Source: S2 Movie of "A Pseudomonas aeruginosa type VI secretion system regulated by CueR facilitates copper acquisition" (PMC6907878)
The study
The authors ask whether the H2 type VI secretion system (H2-T6SS), one of three such protein-export machines in P. aeruginosa, has any link to metal ions, and how it is regulated.

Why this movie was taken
It compares H2-T6SS assembly under different metal conditions. Strain PAO1 carries chromosomally encoded ClpV2-sfGFP (green); ClpV2 is an H2-T6SS component, and discrete green foci are read as assembled machines. Grey is phase contrast, showing the rod-shaped cells. Cells were grown in LB with 0.25 mM EDTA (a metal chelator), alone or with 0.1 mM ZnSO4, CaSO4 or CuSO4, to OD600 = 1.0, then put on a PBS agarose pad. Conditions appear to follow one another, each labelled top left; the first frame reads PAO1(Control), the last PAO1(EDTA+Cu). Middle labels and their order were not checked. Imaging ran 10 min, one image per 20 s, played at 10 frames per second. No scale bar or clock seen.

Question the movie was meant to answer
Do the number and behaviour of ClpV2-sfGFP foci differ between the metal conditions, and if so, how?

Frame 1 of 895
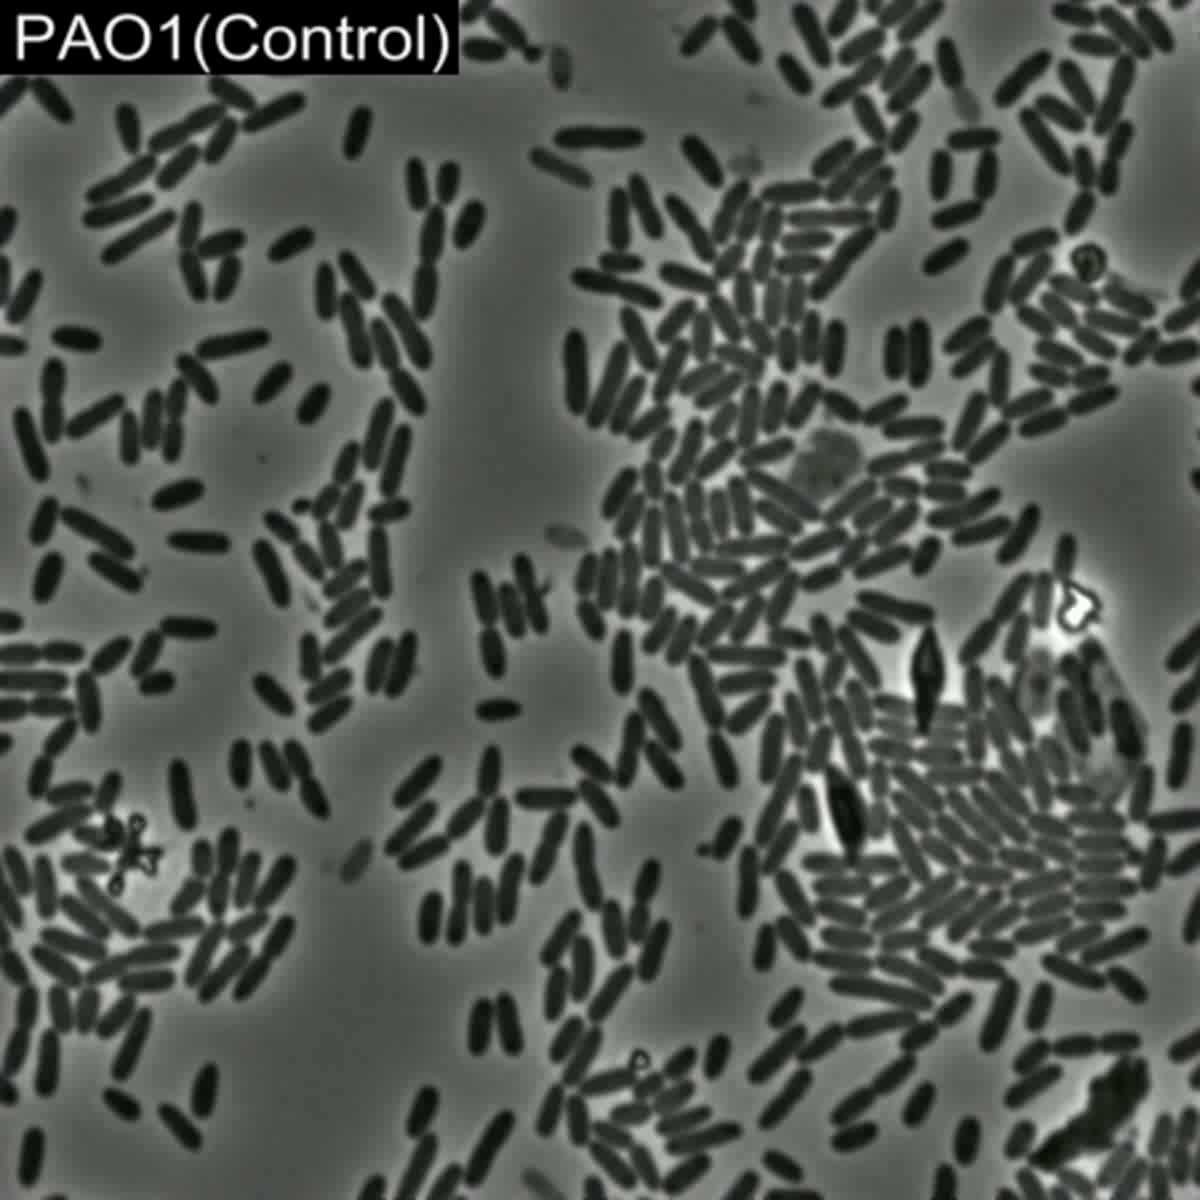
These are Pseudomonas aeruginosa PAO1 cells, Gram-negative rods that can build three type VI secretion systems; this movie follows H2. From work on T6SSs generally, a membrane-anchored baseplate seeds an inner Hcp tube wrapped in a contractile sheath. Sheath contraction drives the tube and its VgrG spike out of the cell with effectors, and the ATPase ClpV then dismantles the spent sheath for reuse. ClpV2-sfGFP should therefore be diffuse in the cytoplasm when idle and gather into foci on H2 sheaths, especially contracted ones. Foci count as assembled machines, and their turnover hints at firing and recycling. The experiment asks whether chelating metals with EDTA, then adding back zinc, calcium or copper, changes how many cells build H2 machines.

In this control field, H2 assembly looks absent or rare: I can pick out no convincing ClpV2 focus, even among the tightly packed cells in the close-up, where contact between neighbours is extensive. The reporter may be diffuse, scarce or too dim to see here. Most rods are intact and phase-dark, and some are joined end to end, as in division. A few pale ghosts have probably lost their cytoplasm, but nothing here ties that to T6SS attack. One frame cannot show dynamics.

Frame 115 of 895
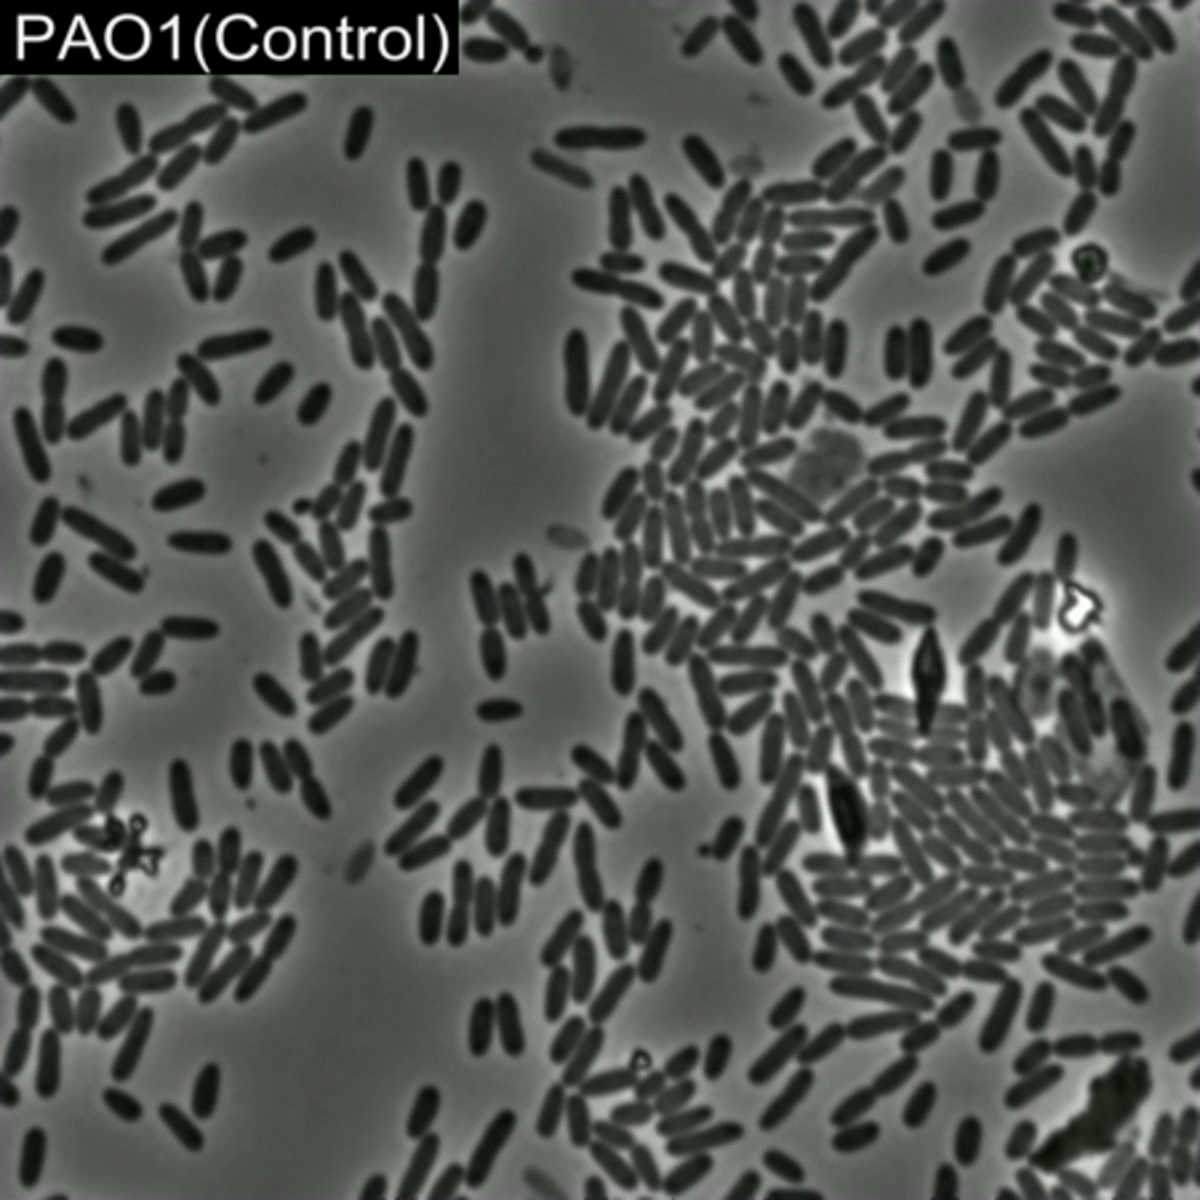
The control cells still appear to keep H2 idle: no convincing ClpV2 focus forms or disappears in the frames I have, so I see no sign of sheaths being built, fired or recycled. If the movie splits its time equally among about five conditions, this spans roughly six minutes, which makes the low activity more persuasive than one snapshot did. A brief or dim focus could still be missed. Neighbours stay pressed together throughout without visible assembly, so contact alone does not seem to trigger H2 here. One guess is that metal-replete cells make too few H2 components.

The rods barely elongate and none clearly completes division, as expected on a PBS pad, which supplies buffer but no carbon source. Pale ghosts persist, with no obvious new lysis. Partway through, one or two rods at the upper edge of the large cluster shift apart, probably by passive slipping or brief motility.

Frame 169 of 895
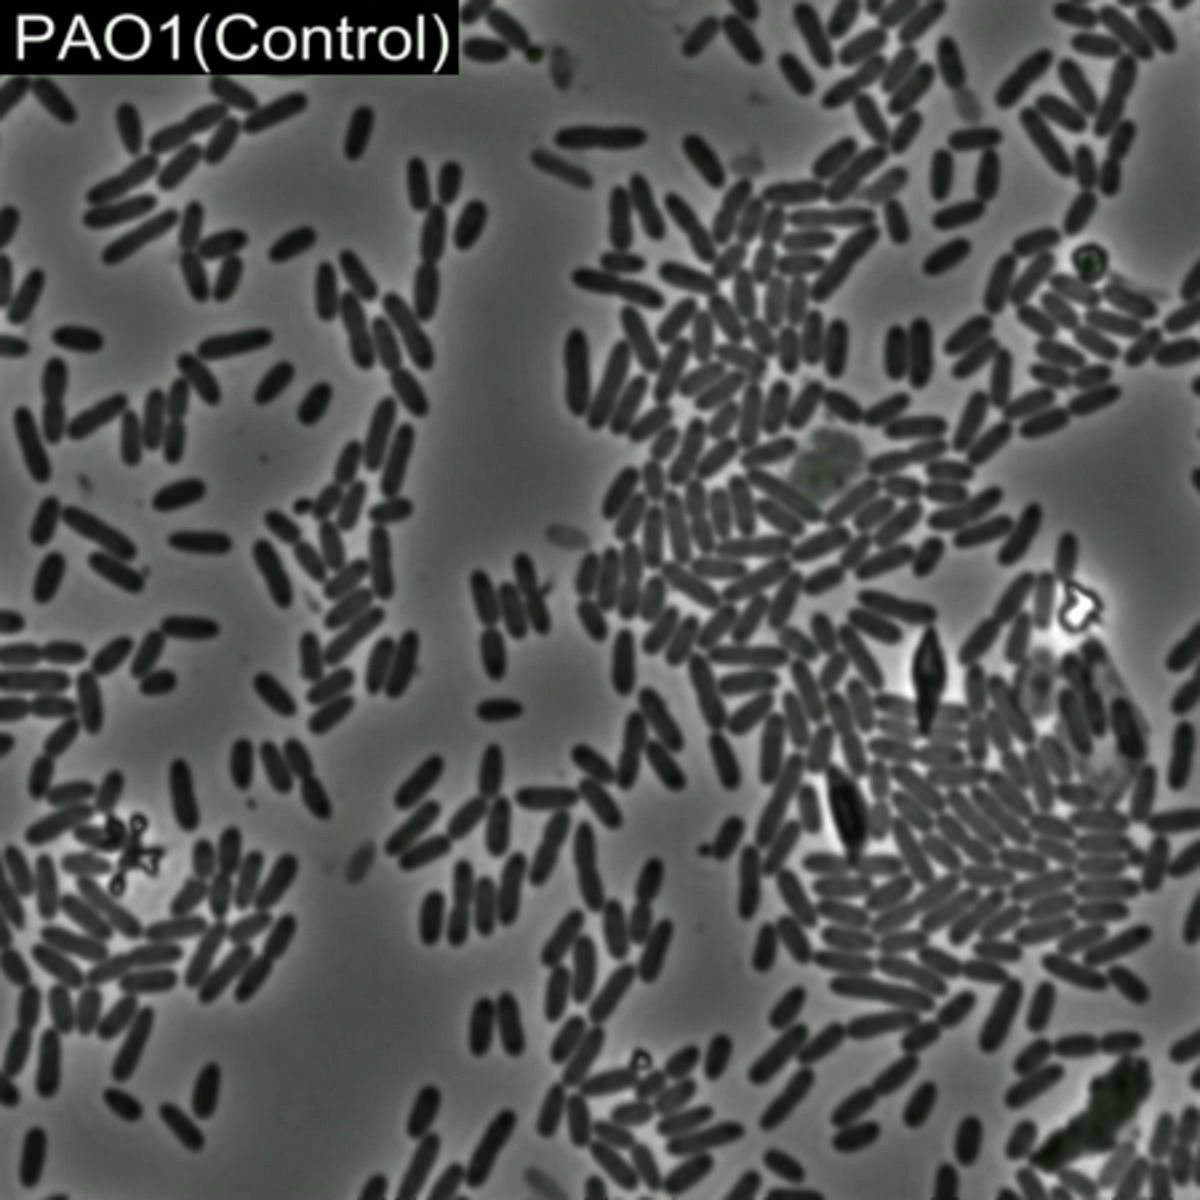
The control cells still keep H2 idle: no ClpV2 focus appears or vanishes in any of the hundreds of rods, packed or isolated, across nearly thirty successive images that bring the control close to the end of its ten minutes. In other bacteria, T6SS sheaths assemble, contract and are dismantled over seconds to a few minutes, so a population cycling regularly should have shown foci by now, though very dim ones, or ones that come and go between images 20 s apart, could escape. The rods also show no diffuse ClpV2-sfGFP above background. The block therefore probably lies in making the components rather than in assembly or firing, unless the display hides a weak cytoplasmic signal. Earlier work puts H2 under quorum sensing and iron availability (PMC3804575), with the iron regulator Fur as the likely repressor, so repression in metal-rich LB is plausible.

The rods hold their size and neighbours, and no new ghosts appear, so this is a stable baseline for the EDTA-grown cells.

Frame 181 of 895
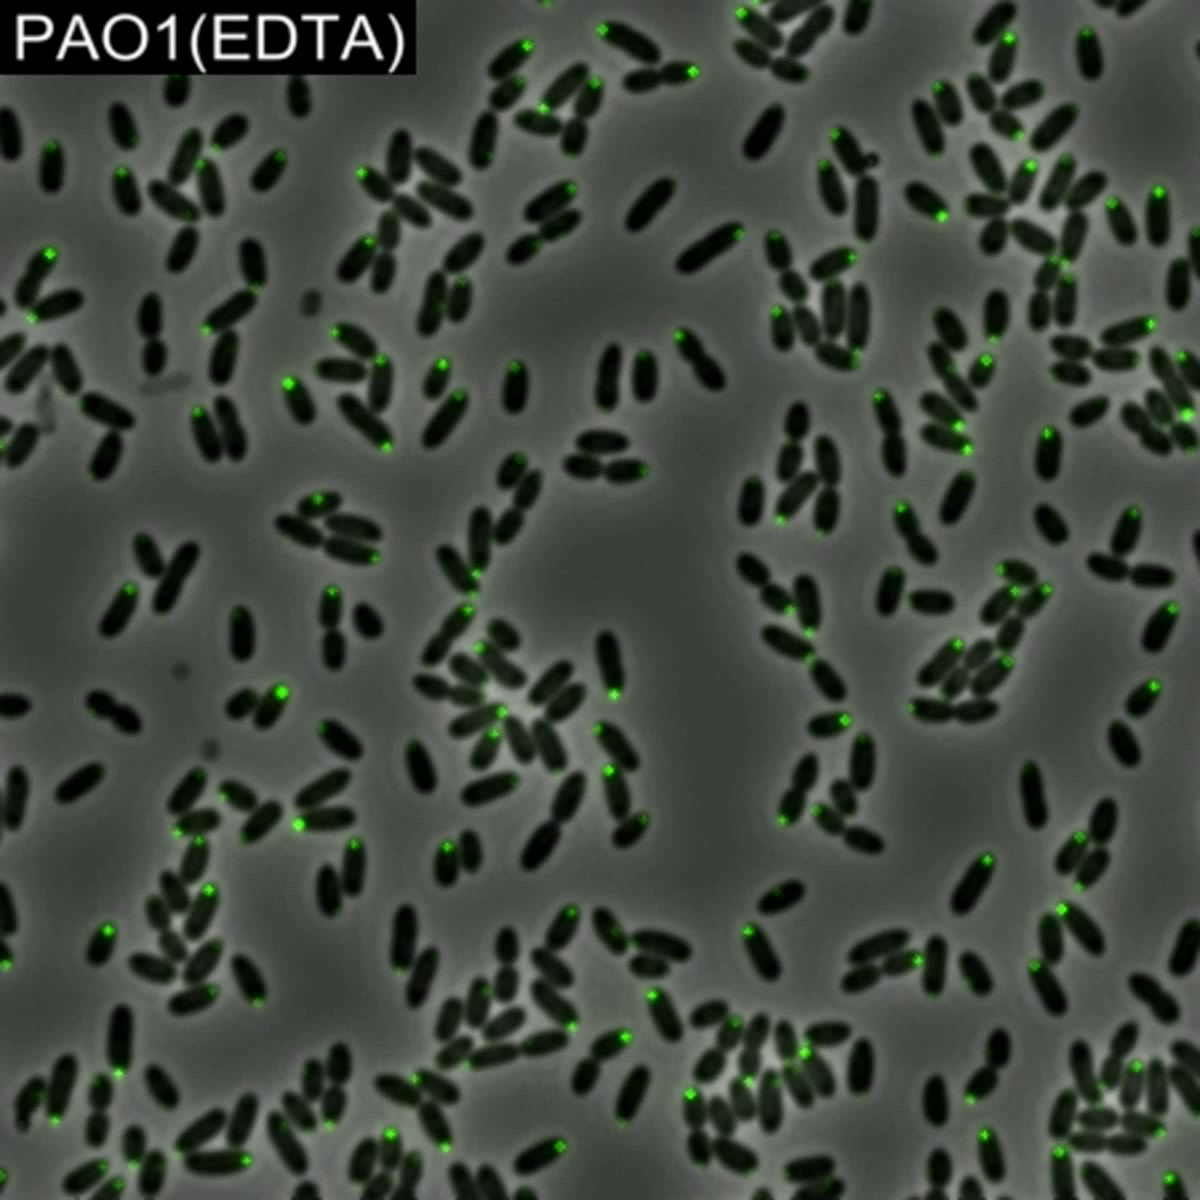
Cells grown with EDTA have turned H2 on: somewhere between half and three-quarters of the rods, depending on how faint a focus is counted, carry a ClpV2-sfGFP focus, against none in the control. The rods also glow diffusely, as expected if they make more ClpV2. This is a different field of separately grown cells, so the contrast shows the state reached during growth with the chelator, not machines switching on between frames.

Most positive cells hold one focus at or near a pole. In long or joined, dividing rods, about nine foci in ten lie in the outer half, toward an older pole rather than the new septum, and most such rods carry just one. Isolated rods carry foci too, so H2 assembly here does not need contact with a neighbour. Neighbouring cells differ in brightness, suggesting uneven expression or different stages of assembly and recycling.

EDTA probably withdraws a metal that keeps H2 genes repressed, which supports the earlier guess; iron, zinc and copper are all candidates, since it binds them more tightly than calcium. Envelope stress from losing divalent cations is an alternative, though the rods look intact. One frame cannot distinguish cycling machines from static polar clusters of the fusion.

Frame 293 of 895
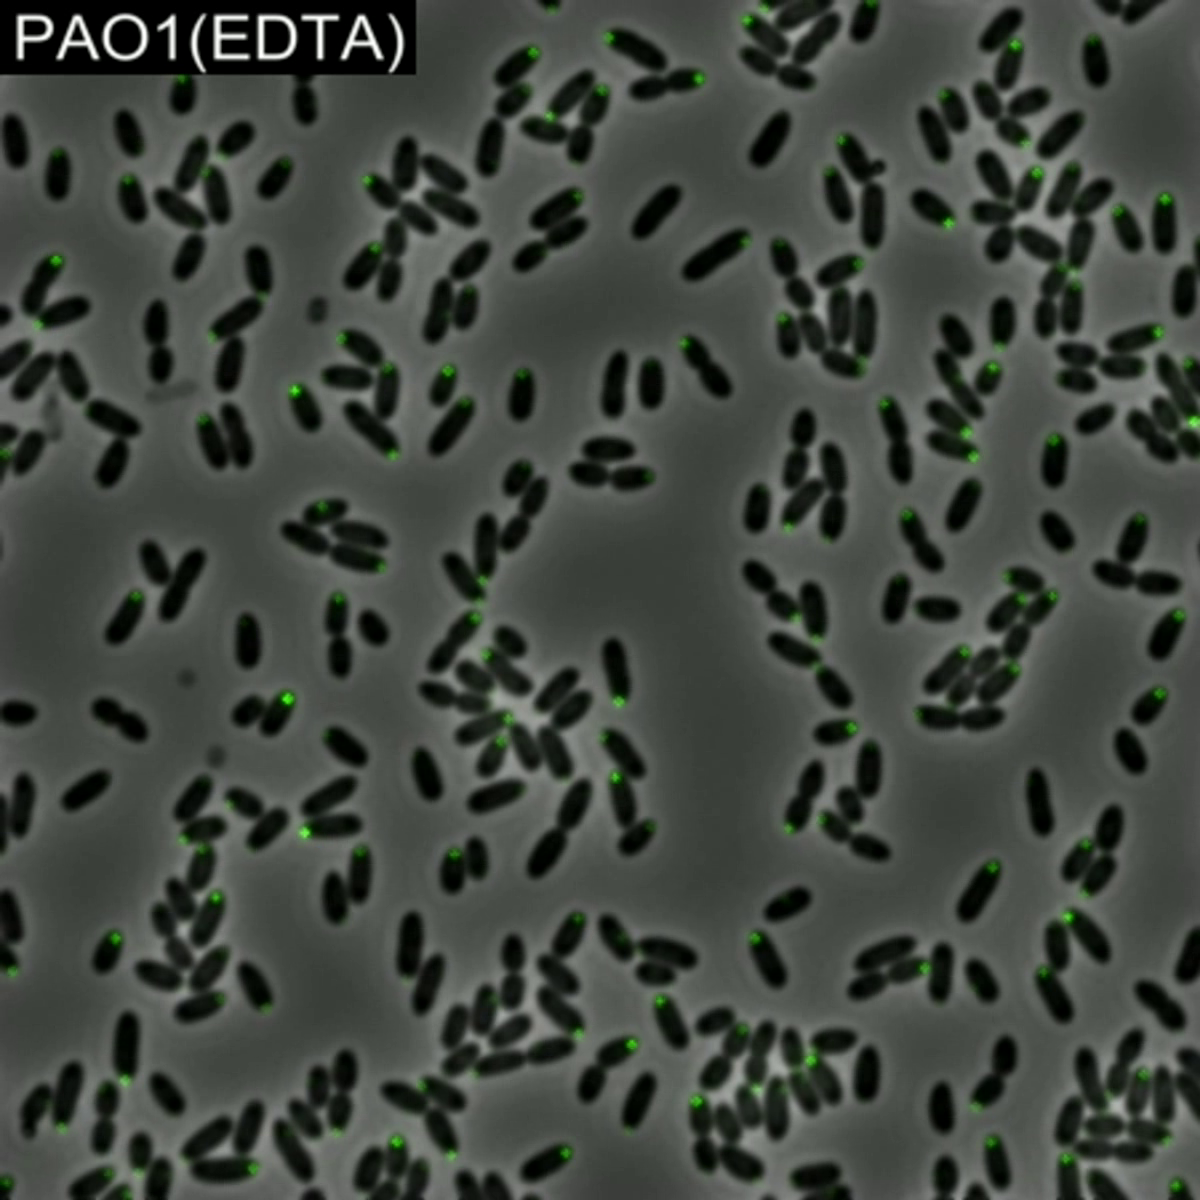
The EDTA-grown cells keep their ClpV2-sfGFP foci rather than visibly cycling them. In image after image over about six minutes, foci stay at the same pole of the same rod, packed or isolated, and no clear focus appears in an empty cell, moves to another pole or vanishes abruptly. In another study of P. aeruginosa H2, new ClpV2 foci marked sheath contraction and foci lasting more than two minutes were left out of activity counts (PMC11323562), so the foci here are unusually long-lived for firing events.

They may be sites where ClpV2 stays bound to a persistent or slowly recycled sheath, or polar deposits of the fusion. In Burkholderia thailandensis, one ClpV-sfGFP gathers at the poles even without its T6SS genes (PMC6394029), so a polar focus is not proof of a machine. Firing and rebuilding at one site faster than the 20 s image interval also remains possible. Bright and faint cells keep their rank, so uneven expression now explains their differences better than different stages of recycling.

Foci dim together across the field to about two-thirds of their starting strength, which suggests photobleaching rather than coordinated disassembly. The rods neither grow nor visibly lyse, so neither sustained H2 foci nor chelation causes obvious killing here.

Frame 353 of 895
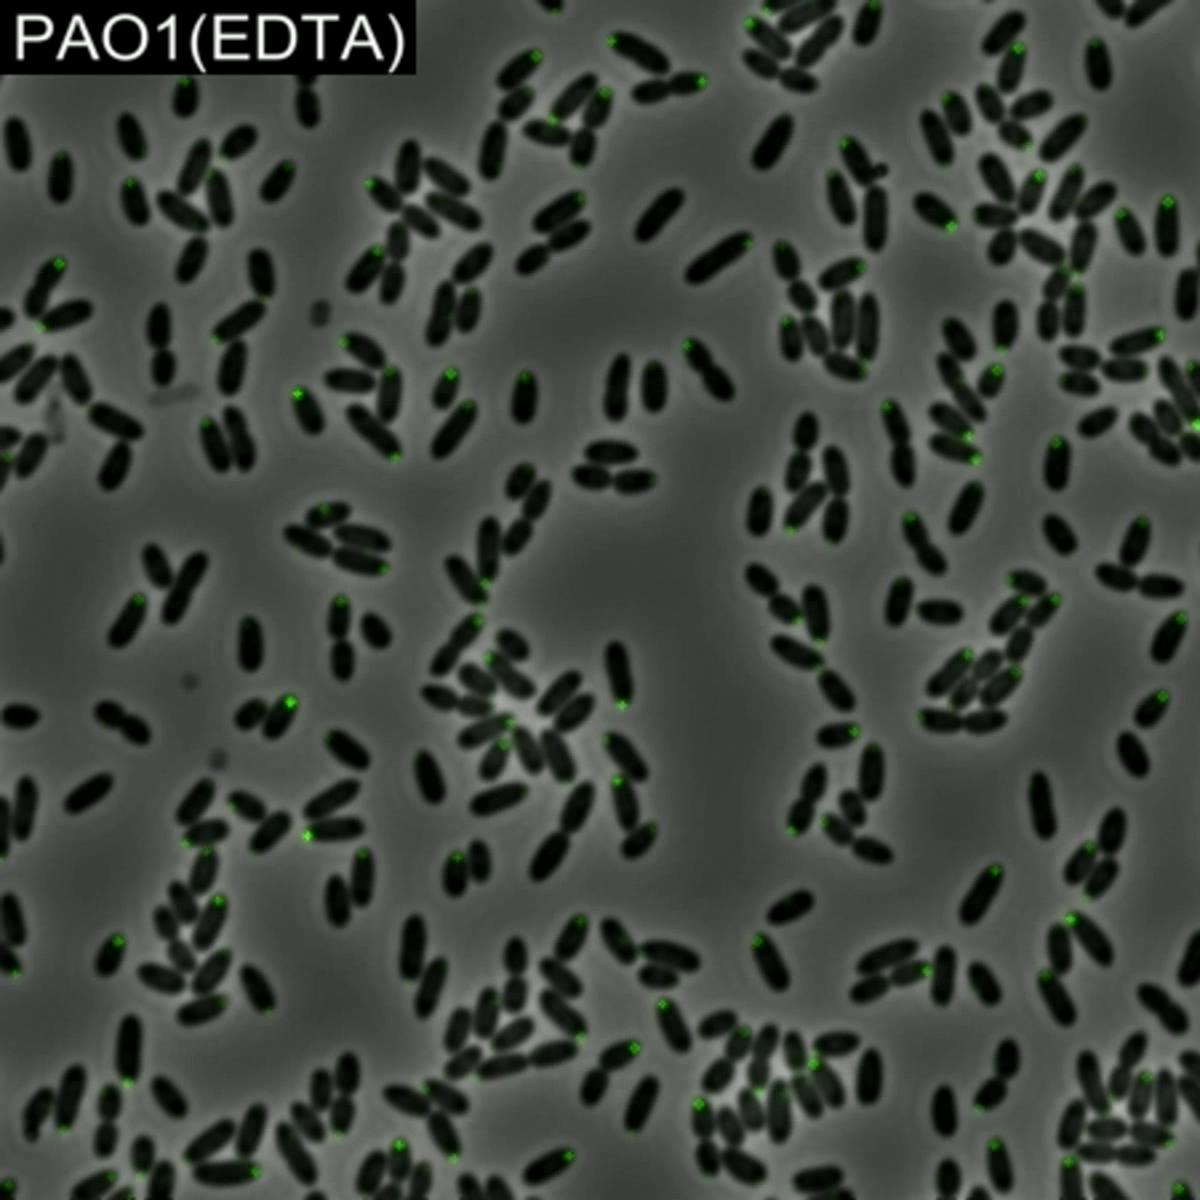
The EDTA-grown cells hold H2 in the same state to the end of roughly ten minutes: rods with a polar ClpV2-sfGFP focus keep it at that pole, and I see no clear gain in rods without one. This makes the on/off difference look like something set during growth, through how much H2 protein each cell made, rather than cells taking turns to fire. Foci fade a little further and together, still consistent with bleaching.

One new possibility is energy. ClpV-type ATPases use ATP to take spent sheaths apart, so rods on a pad with no carbon source might recycle sheaths slowly and leave ClpV2 parked on them. That is a guess, and inactive polar clusters would look the same.

Touching neighbours stay intact even beside bright foci. Sister cells usually carry immunity proteins against their own T6SS effectors, so their survival does not show that H2 is silent.

